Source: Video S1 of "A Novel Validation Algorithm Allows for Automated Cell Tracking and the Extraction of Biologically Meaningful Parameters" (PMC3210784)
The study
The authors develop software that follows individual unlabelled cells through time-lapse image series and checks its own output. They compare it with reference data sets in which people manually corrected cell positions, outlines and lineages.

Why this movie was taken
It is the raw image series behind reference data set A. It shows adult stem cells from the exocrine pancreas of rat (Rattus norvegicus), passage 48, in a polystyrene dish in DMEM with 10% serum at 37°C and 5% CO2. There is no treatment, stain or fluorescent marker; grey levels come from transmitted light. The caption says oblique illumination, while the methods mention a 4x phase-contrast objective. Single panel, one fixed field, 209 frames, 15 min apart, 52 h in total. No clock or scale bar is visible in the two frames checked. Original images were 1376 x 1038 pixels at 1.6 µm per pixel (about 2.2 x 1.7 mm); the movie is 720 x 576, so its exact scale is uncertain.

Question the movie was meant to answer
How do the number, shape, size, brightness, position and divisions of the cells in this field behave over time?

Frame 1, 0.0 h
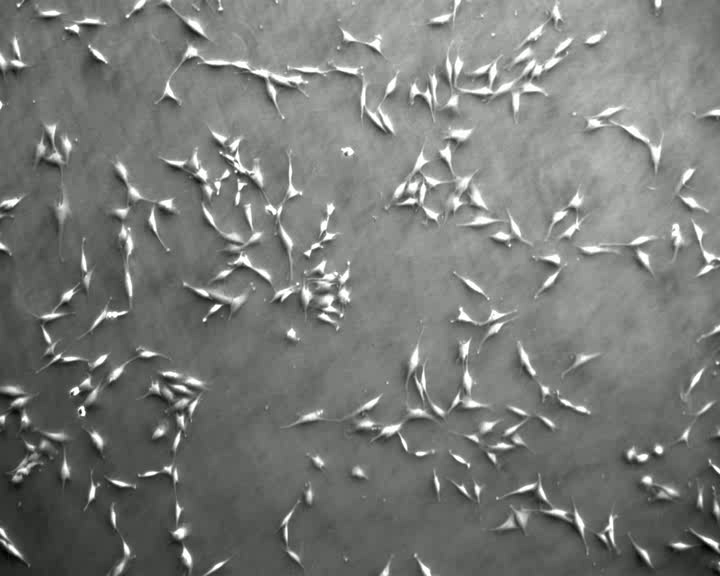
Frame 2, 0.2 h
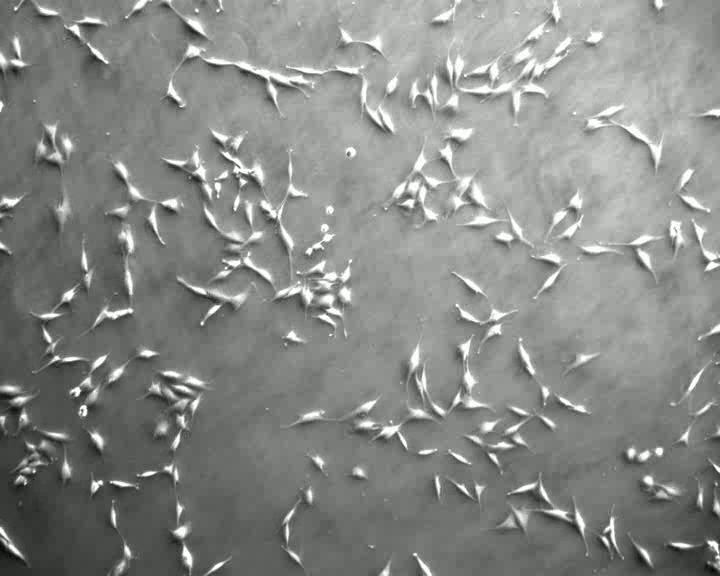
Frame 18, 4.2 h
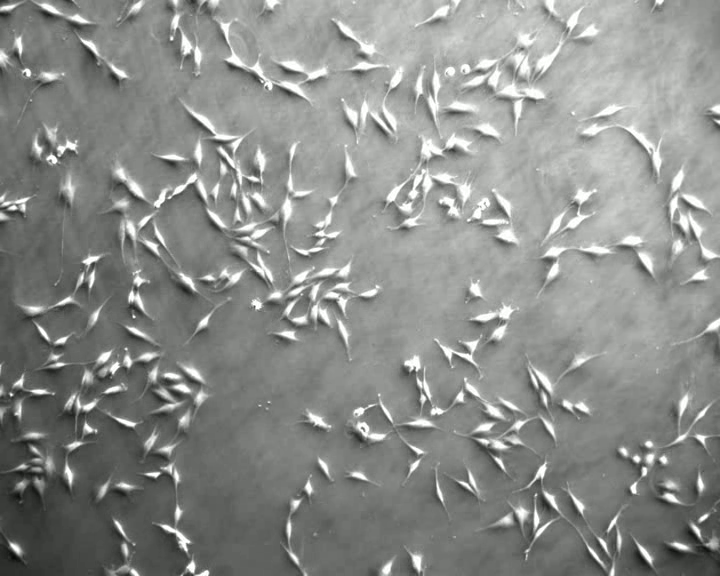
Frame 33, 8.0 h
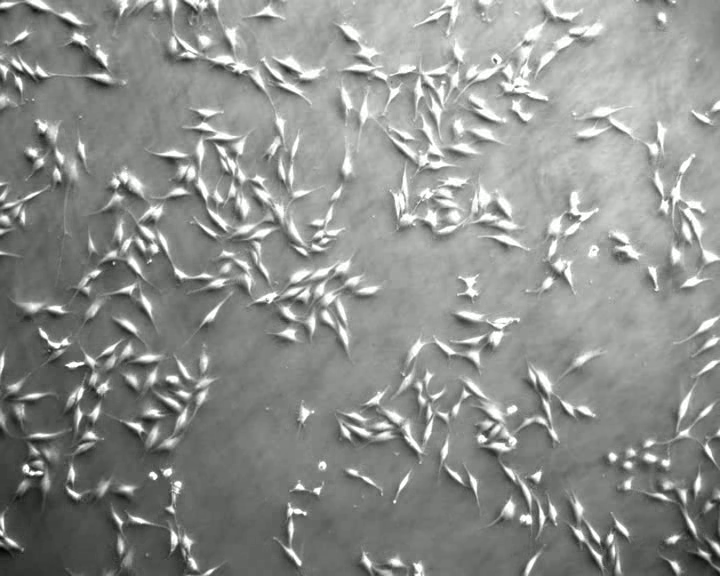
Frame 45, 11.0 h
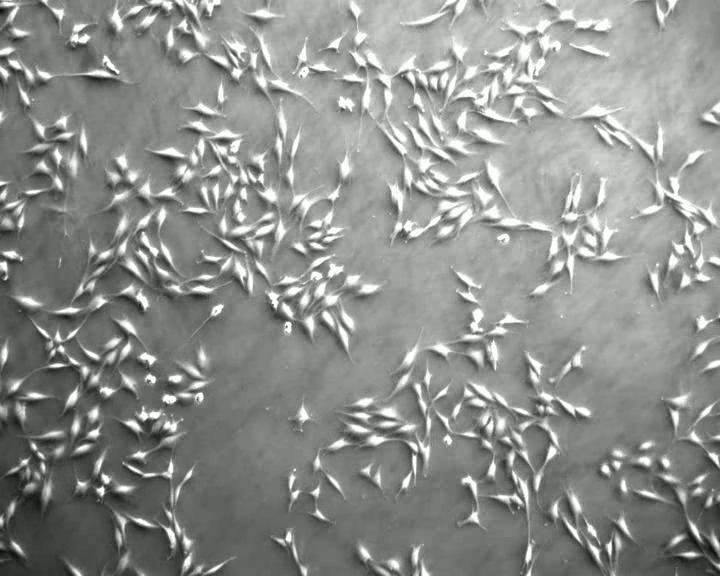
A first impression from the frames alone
A cell that shuttles on one track, never seen to divide, is reduced to a strand as the colony fills. Seen: a pale, thinly spread cell with a very long straight process is followable from 0.0 h. In the first 20 h its body leaves and re-enters along the same line while the fine tail and its end stay near one place. From about 22 h the body stays put and shows broad parallel fibres. From about 36 h neighbours crowd it into a strand with a bright knob, still present at 52.0 h. It is not seen to round while the population grows about eightfold. Inference: a senescent or myofibroblast/stellate-like cell, or a different cell type carried in the culture. The late narrowing could mean that it is passively compressed, loses adhesion or is overgrown. Identity across early intervals is probable, not proven.

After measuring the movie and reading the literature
Undivided pale cell squeezed to a thread
In a rat pancreatic culture whose cell number rises about eightfold in 52 hours, one pale, thinly spread cell moves up and back along one line, is never seen to divide, and narrows to a thin strand with a bright body as its neighbours crowd in.

This is one cell in one movie. Three tests that would settle it could not be done here: the authors' reference lineage was not available, there are no markers, and there is no depth information. One test went against me: an unguided tracker started early lost the cell at frames 21-23, and later starts departed from my guided track at frame 113. Its identity therefore rests on close-ups at every second frame or finer, in which I see one object throughout.

The cell starts as a pale, thin body with a long straight tail. It climbs about 145 µm, returns by about 24 h, and then stays within about 20 px: one out-and-back trip, not repeated shuttling. Its sheet is about 20 px wide to about 30 h, then falls to a strand of 2-4 px with a bright body. Nearby detected cells rise from 12 to about 26 meanwhile. Width and crowding move oppositely, but both change with time, so this does not show that crowding is the cause.

It was not seen to divide. Of 144 other cells followed to the end, 142 gave a rounding-like score and this cell did not. The 142 is inflated by tracking swaps, and two others gave none either. The late margin is thin: 20.5 against a lowest control of 21.7. Plotted complete cycles in the paper stay below 40 h.

The first reader's fixed tail end needs correcting. At about 7 h a new end forms 50 px nearer the body. The remnant gathers into a bead, moves back about 110 µm in 5 h and merges in the image with the tail. My test for a connecting thread was too weak to decide, so a simple retracting thread is the plainer reading.

The best account is ordinary: a senescent or myofibroblast-like cell losing spread area among dividing neighbours. Overgrowth, active retraction and another lineage remain open. The nearest paper I opened reports larger non-dividing cells in marrow colonies. The source plots mean cell area falling with density (Fig 10), and its life-time plots omit never-dividing cells by construction. The eight source figures opened do not single this cell out.

None of four other movies, sparsely sampled, showed a second example. Two contain thick, bright spindles without separate daughters, which round up and so differ.

The useful next check is this cell's entry in the reference lineage. Without markers it is a modest single case.

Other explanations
1. Different lineage carried in the culture (stellate, smooth muscle or neural-like). For: unlike its neighbours from frame 1. Against: nothing specific; undecidable without markers. 0.3.
2. Overgrowth: neighbours lie over or under a thin sheet and hide it. For: bright bodies enter its former area; transmitted light cannot show z order. Against: the strand itself sharpens and brightens. 0.25.
3. Active loss of adhesion independent of neighbours. For: tail retraction at f27-36 in open space. Against: main narrowing falls in the hours when neighbours nearly double (f113-145). 0.2.
4. Identity swap or late scratch. For: unguided tracker loses the cell at f21-23 and departs from the guided track at f113. Against: gradual change in close-ups and kymograph, seen frame by frame. 0.07. Some of the upper strand could belong to a second cell, 0.1.
5. Very slow cycle rather than arrest: 52 h cannot exclude it. 0.1-0.15.
6. Drift, focus or splice artefact: no field shift found. 0.01.

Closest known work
Nearest opened: PMC6447157 (selected passages). Same: unlabelled 15-min time-lapse of marrow stromal colonies, non-dividing cells 16% +/- 13% of a colony on average and larger. Differs: human marrow cells; no narrowing to a strand in the passages read. Left as new: only the detailed course of one such cell in this culture.
PMC3210784 (source, opened): area falls with density, heterogeneous cycle times; population level only.
PMC7617726 (passages): beads (migrasomes) on retraction fibres that detach or are taken up by recipient cells. Similar: bead on a left-behind tail. Differs: return to the cell's own tail not found in passages read.
Abstract openings only, not opened: PMC12341899 (enucleated cells migrate), PMC7265309 (protrusion retraction in dendritic cells), PMC12503947 (model of mechanical competition).

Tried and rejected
Field drift: no shift above 0.5 px; frames 1-2 and 208-209 have larger grey-level differences (17.0 and 9.9), causes not pursued. Missed division: stretches viewed at 30 min or finer, score below all controls, late margin about 1 unit. Late knob as another cell: unlikely, but the unguided tracker does not support the link independently. Thread between bead and tail: inconclusive. Width-neighbour correlation as proof of crowding: rejected, shared time trend. Spindles in S5 and S9 as repeats: rejected; they round up (S5 f58 and f188, S9 f125) and re-elongate with what look like two joined lobes. 'Only cell that does not divide': rejected, 2 of 144 other tracks also never passed the score.

